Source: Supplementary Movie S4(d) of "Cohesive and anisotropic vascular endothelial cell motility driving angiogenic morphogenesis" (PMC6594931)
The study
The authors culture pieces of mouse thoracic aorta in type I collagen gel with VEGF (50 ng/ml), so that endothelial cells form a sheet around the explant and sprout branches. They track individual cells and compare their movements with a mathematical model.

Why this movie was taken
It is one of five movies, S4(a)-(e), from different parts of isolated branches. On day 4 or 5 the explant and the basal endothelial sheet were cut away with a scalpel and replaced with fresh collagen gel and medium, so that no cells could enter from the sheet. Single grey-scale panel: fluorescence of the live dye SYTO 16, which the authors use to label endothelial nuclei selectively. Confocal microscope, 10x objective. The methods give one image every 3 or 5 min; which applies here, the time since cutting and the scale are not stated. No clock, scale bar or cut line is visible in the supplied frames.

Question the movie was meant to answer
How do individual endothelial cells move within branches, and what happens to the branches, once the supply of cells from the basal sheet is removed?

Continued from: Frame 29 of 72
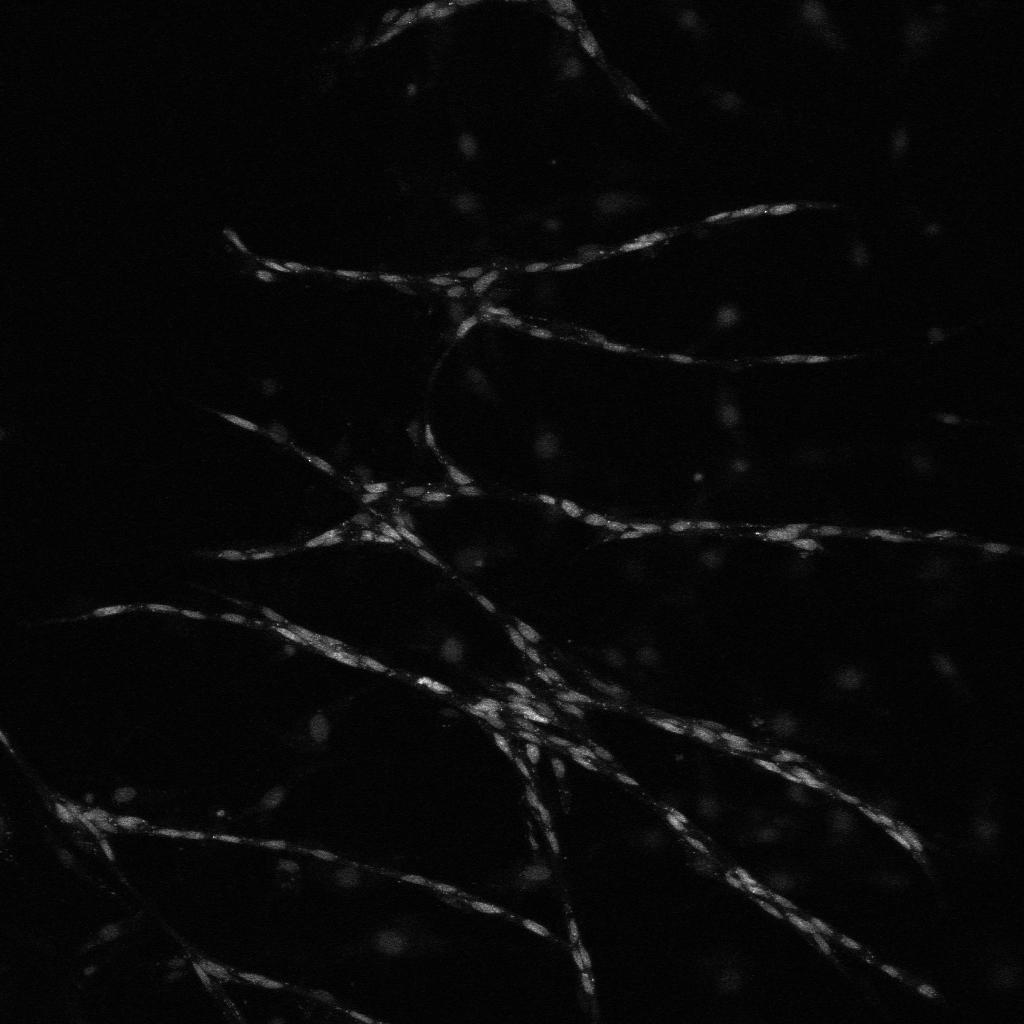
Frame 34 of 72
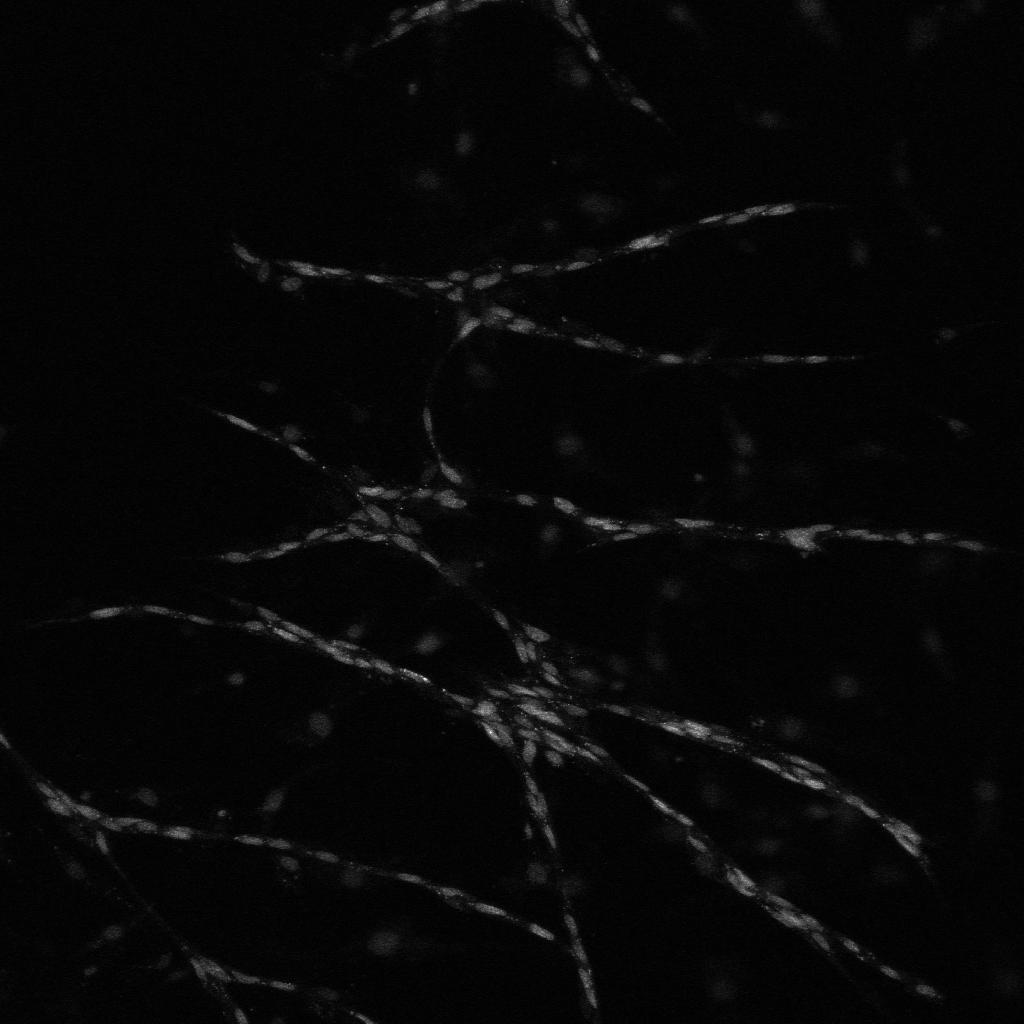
The bright body in the thick left branch resolves into two nuclei that part along the branch, one toward the central junction, the other outward, narrow and brightly flecked, with a small speck between them. Both nuclei persist, so the flash I left open need not mean mitosis or death, although the specks could be debris. Their divergence, not the loss of a cell, opens a gap there.

Cells still diverge in the link between the middle and central junctions. The small nucleus that spanned its sparse stretch closes on the central group, so only a nucleus-poor strand now bridges the gap, unbroken. In the curved link, the lower nucleus starts to climb again. The sideways cell reaches the edge of the central junction but stays a separate, rounder nucleus, which argues against it having been a new branch.

Direction keeps reversing. The upper left tip retracts, and the cell beside it turns back inward. The middle branch's foremost nucleus withdraws while its innermost continues toward the junction; its side process holds its length. In the descending branch, the cell that crossed from the lower left moves on within the file, while the next lower left nucleus waits short of the contact.

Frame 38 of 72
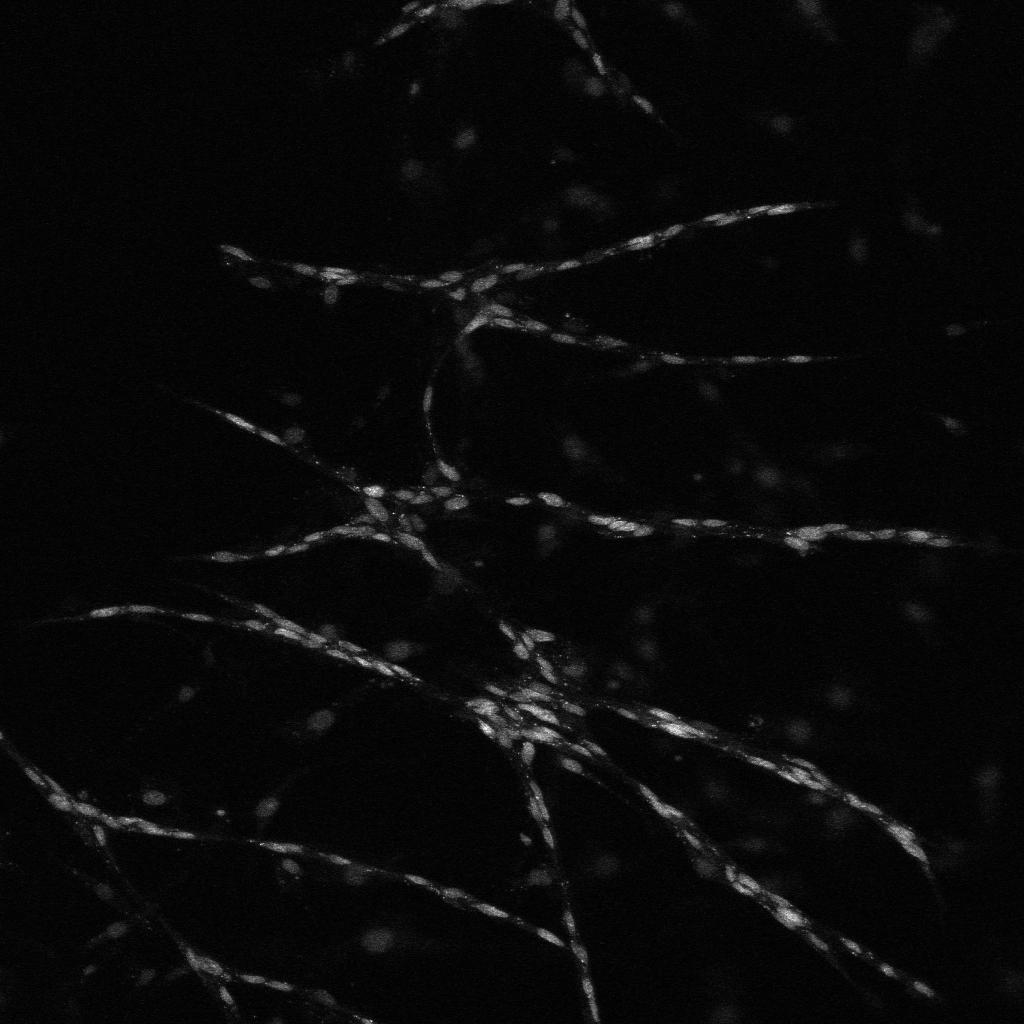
Both nuclei from the thick left branch's bright body survive. The outward one narrows into a very bright, thin bar with specks beside it, then returns to ordinary brightness against its neighbour, while the other settles at the central junction. Death is therefore unlikely; squeezing within the file or adhering debris might explain the flare. The base of the branch is now nucleus-poor because its cells left in opposite directions.

Divergence continues too. In the link between the middle and central junctions, the nearest cells draw further apart, and the strand is so faint that a break cannot be excluded. The middle branch's leader keeps retreating while its inner cells approach the junction, and its side process is withdrawn. The lower right arm's leading pair moves back as its tip shortens.

Other cells move outward. In the curved link the climbing nucleus is about halfway to the upper junction. The formerly sideways cell turns and leaves the edge of the central junction alongside the long lower right branch. The leader of the lower arm left of the middle junction advances, and the next lower left nucleus nears the descending branch. The thick left branch shows a longer side process, possibly a sprout, though brighter signal overall exaggerates faint tips.

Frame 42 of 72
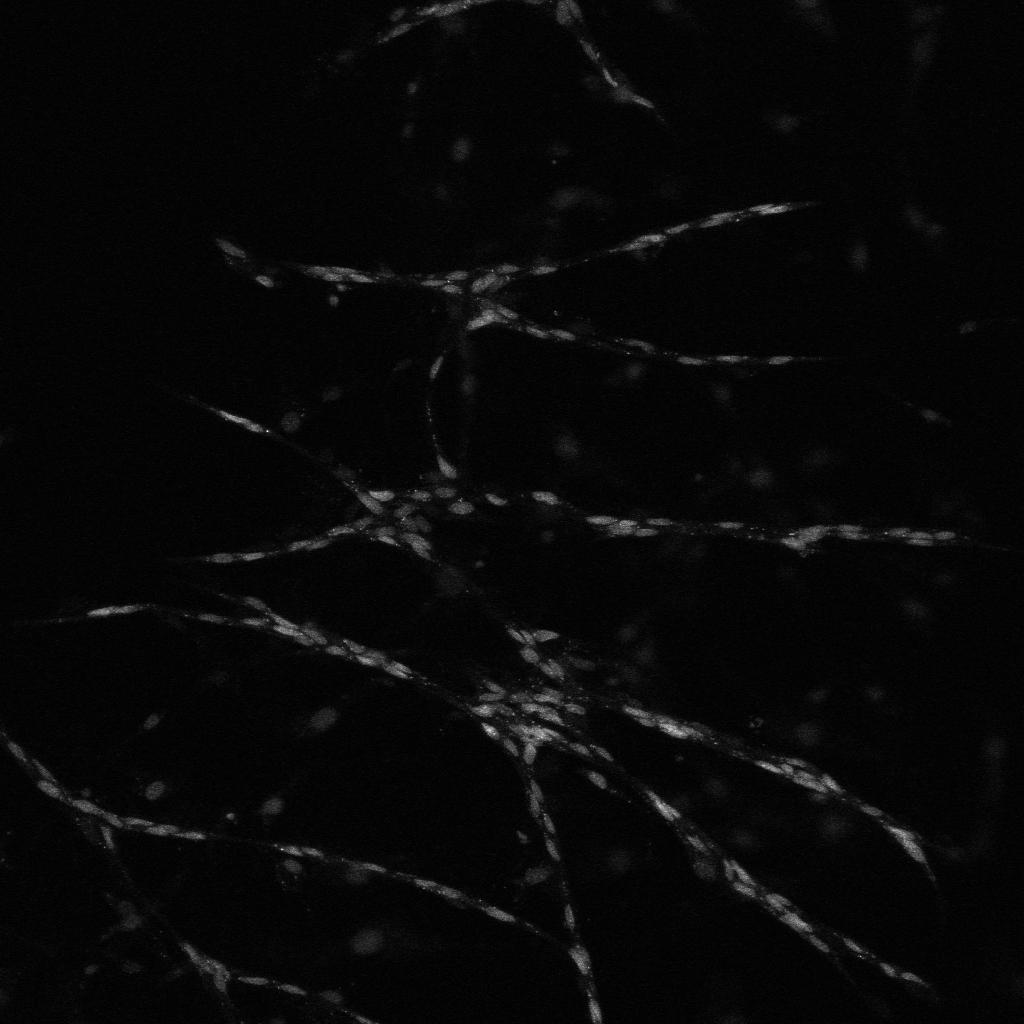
A cell just below the upper left arm is probably dividing: its rounded nucleus condenses abruptly into a bright, compact mass, and then two smaller, similar bodies lie apart in its place. This sequence fits metaphase and anaphase better than death, though fragments could look alike, and later daughter nuclei would have to confirm it. The cell lies outside the file and may not be endothelial. The arm itself stays continuous, but its inner nuclei move back toward the upper junction, leaving a gap behind the outermost pair.

Cells keep using sparse links as tracks. In the curved link the climbing nucleus nears the upper junction, while the lower one barely moves, so this looks like transit rather than lasting refilling. The strand between the middle and central junctions remains faintly visible, making the break I could not exclude less likely, though nearby cells still draw apart.

A second lower left nucleus enters the descending branch and joins its file, as one did before. Repeated transfer strengthens the case for a joined path, though a lumen cannot be seen. In the thin upper-left branch, the follower that crawled out from the middle junction catches up with the leader. The cell that left the central junction keeps moving beside the long lower right branch, behind a long thin process.

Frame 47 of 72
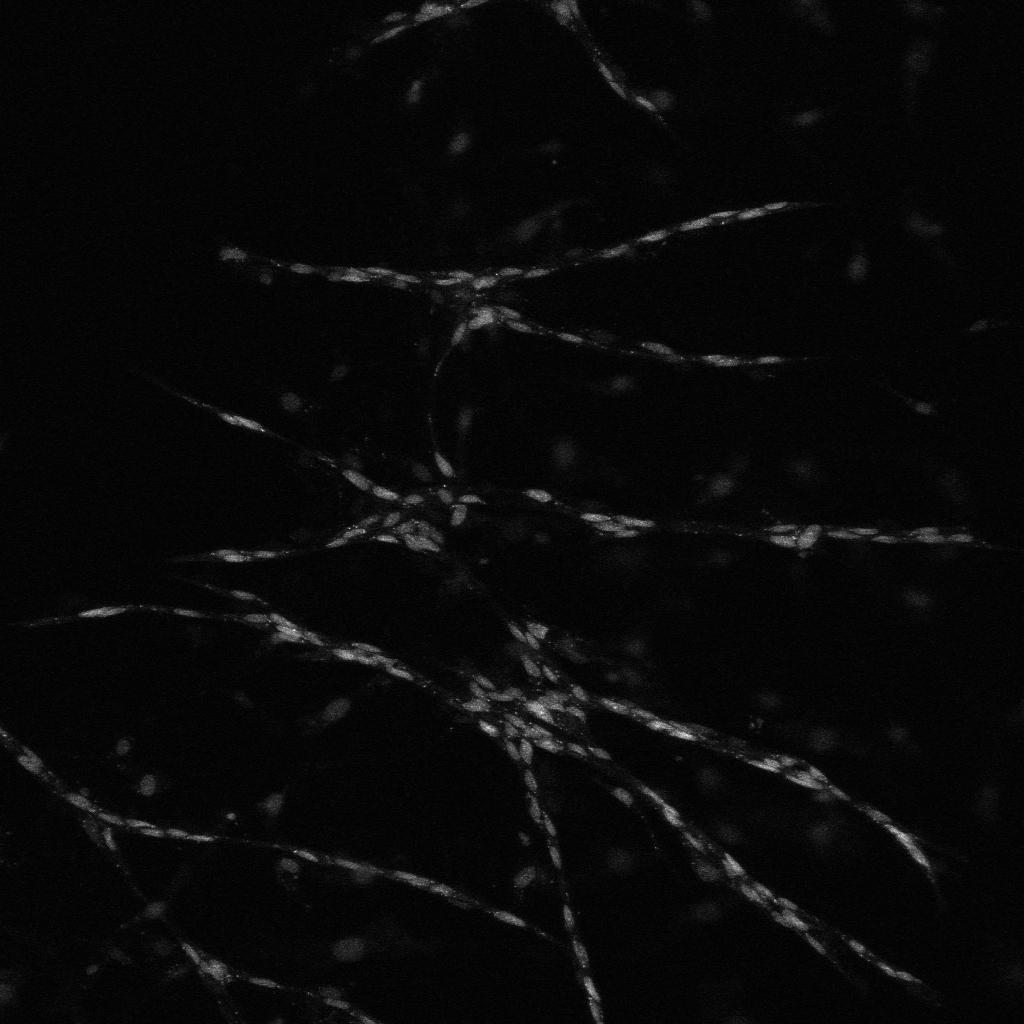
The endothelial cells continue to shuttle between branches and junctions, and links that carry them stay open as nucleus-poor threads. The climbing cell in the curved link joins the upper junction, completing transit and leaving only the lower nucleus behind. The strand between the middle and central junctions persists too, probably as stretched cell processes, which further argues against a break.

In the thin upper-left branch, the small follower overlaps the longer leading nucleus and begins to emerge ahead of it as the tip extends, probably another exchange at the tip. New cells from the middle junction enter the branch's base. In the crowded branch, inner cells move back and close the gap beside the central junction while its tip advances.

A nucleus now lies within the thick left branch's lengthening side process, strengthening the sprout idea. The cell beside the long lower right branch extends its thin process away from that branch, possibly another sprout. Below the upper left arm, one of the two bodies becomes a dimmer, rounder nucleus that settles at the arm's edge; the other is lost from view, so division remains likely but not proven.

At the lower left contact, a faint process still ends at or just short of the descending branch, which keeps the transferred nuclei in its file.

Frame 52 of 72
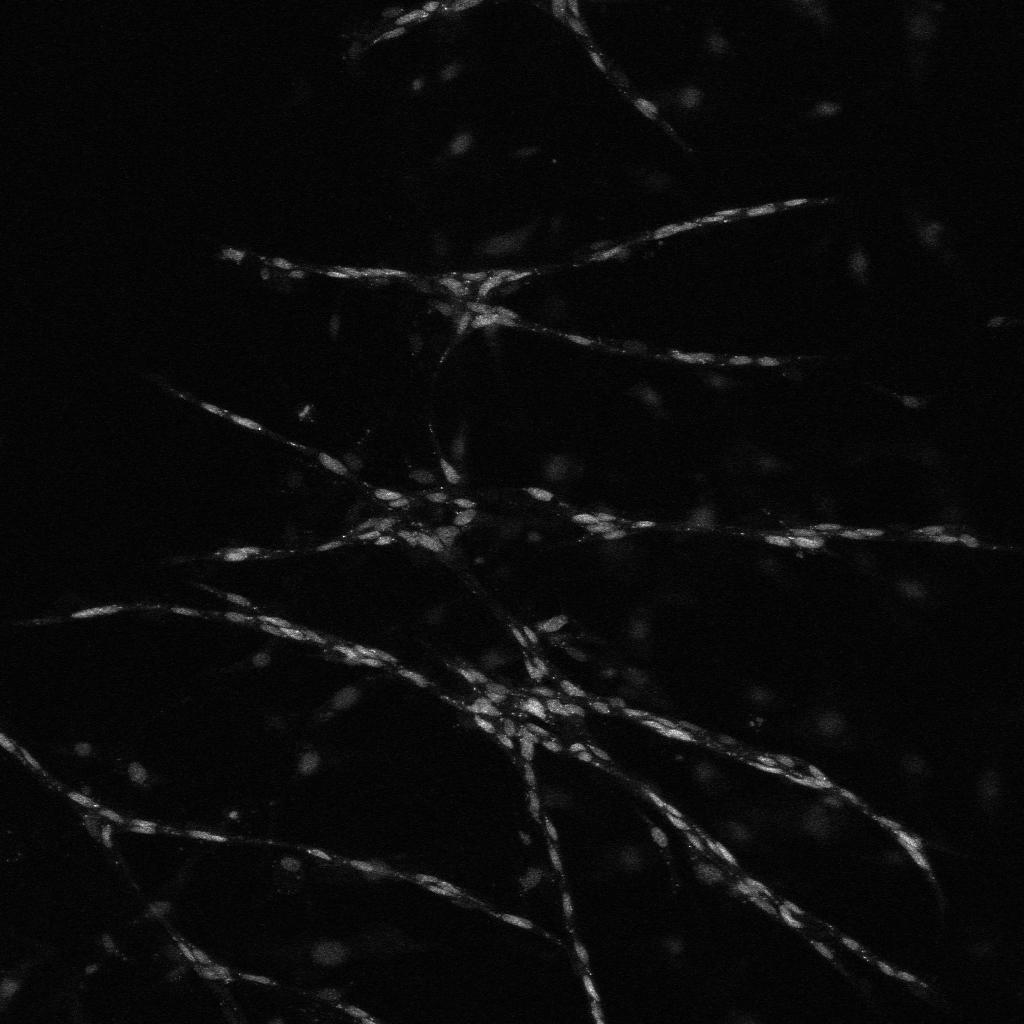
The single-file cells keep redistributing, and the clearest new motion is beside the long lower right branch. The nucleus there travels outward along its diverging process, which also lengthens, so one cell may be leaving its parent file or leading a sprout; no gap opens behind it, and whether it stays attached cannot be seen.

The curved link's remaining nucleus slips back slightly to the edge of the middle junction, so the link again looks almost nucleus-free, yet the thread holds. In the thin upper-left branch, the small nucleus draws clear ahead of the former leader and the tip extends with it, completing the exchange, while a cell from the middle junction follows. The upper right arm's leading nucleus also moves up with its tip. The topmost branch, long retracting, now extends its process; a follower has come up to overlap its nearly stationary leading nucleus.

At the strand's lower end, one cell swings sideways off the branch axis. Near the thin upper-left branch, an isolated nucleus becomes compact and bar-like: mitosis or early death. The lower left process again reaches the descending branch; fusion stays unproven.

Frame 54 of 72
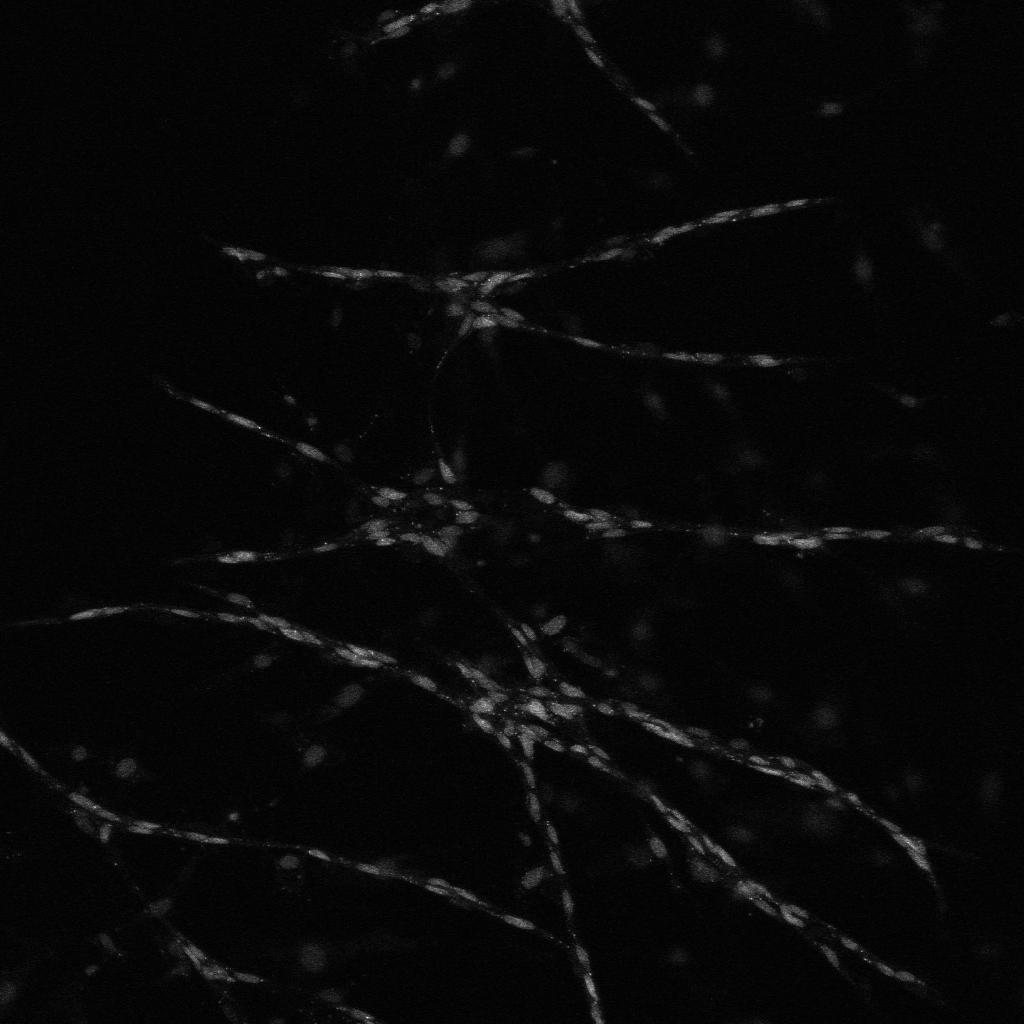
A cell near the thin upper-left branch is dividing: its compact, bar-like chromatin parts into two similar, smaller bodies, roughly at right angles to the bar, as expected when anaphase pulls a metaphase plate apart. This favours mitosis over the early death I left open, although later daughter nuclei would have to confirm it. The cell lies outside the file and may not be endothelial, so it cannot yet be counted as a new supply for the branches.

In the topmost branch, the overlapping follower slips past the stationary leader and now lies further into the tapered end, probably a third kind of branch tip where cells exchange the lead as the end regrows. In the thin branch, a following cell crawls quickly outward toward the leading pair while the leader and tip also advance, lengthening the gap toward the middle junction. A follower in the upper left arm likewise closes on the leading nucleus. The cell beside the long lower right branch edges outward. The connecting threads hold.

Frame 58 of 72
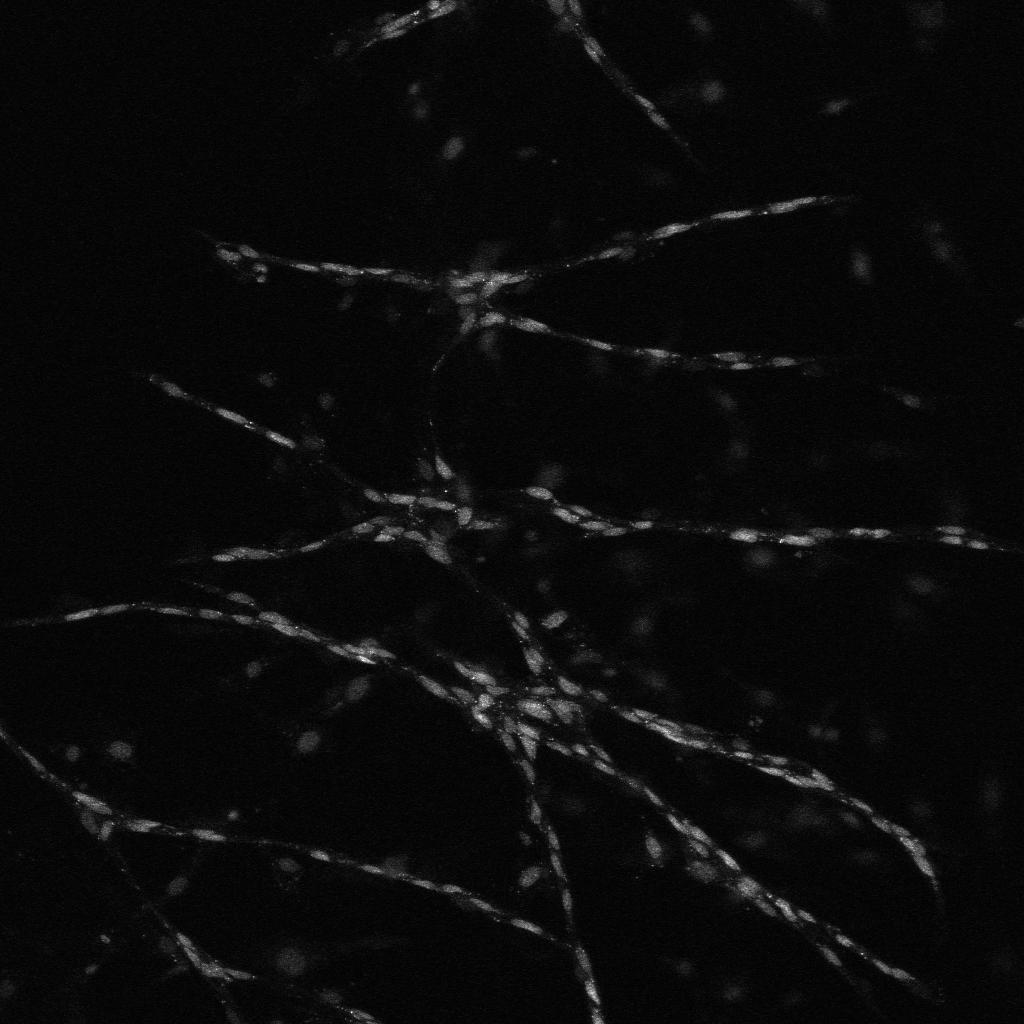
The endothelial cells partly reverse their earlier divergence and feed sparse stretches from the junctions. In the lower right arm, a cell leaves the upper junction and inner single-file cells now travel outward, against the retreat I described before. At its tip one of them slides past the leading nucleus and takes the front, while the displaced leader moves back. The middle junction's ring-like cluster draws into elongated files, one pointing toward the thin upper-left branch; another cell lengthens toward the gap before the middle branch. Probably the cells repolarise and realign along neighbouring branches, though no pulling force can be seen here.

In the thin upper-left branch, the leader runs outward by more than a nuclear length and the tip advances with it, while the follower closes on the second nucleus, leaving a long nucleus-poor stretch behind. The upper right tip also lengthens a little.

Two separate, dimmer, rounder nuclei now lie near the dividing cell's former site, farther apart. They fit separating daughters and further support mitosis, though their endothelial identity remains unknown. The cell beside the long lower right branch pauses, and both connecting links persist.

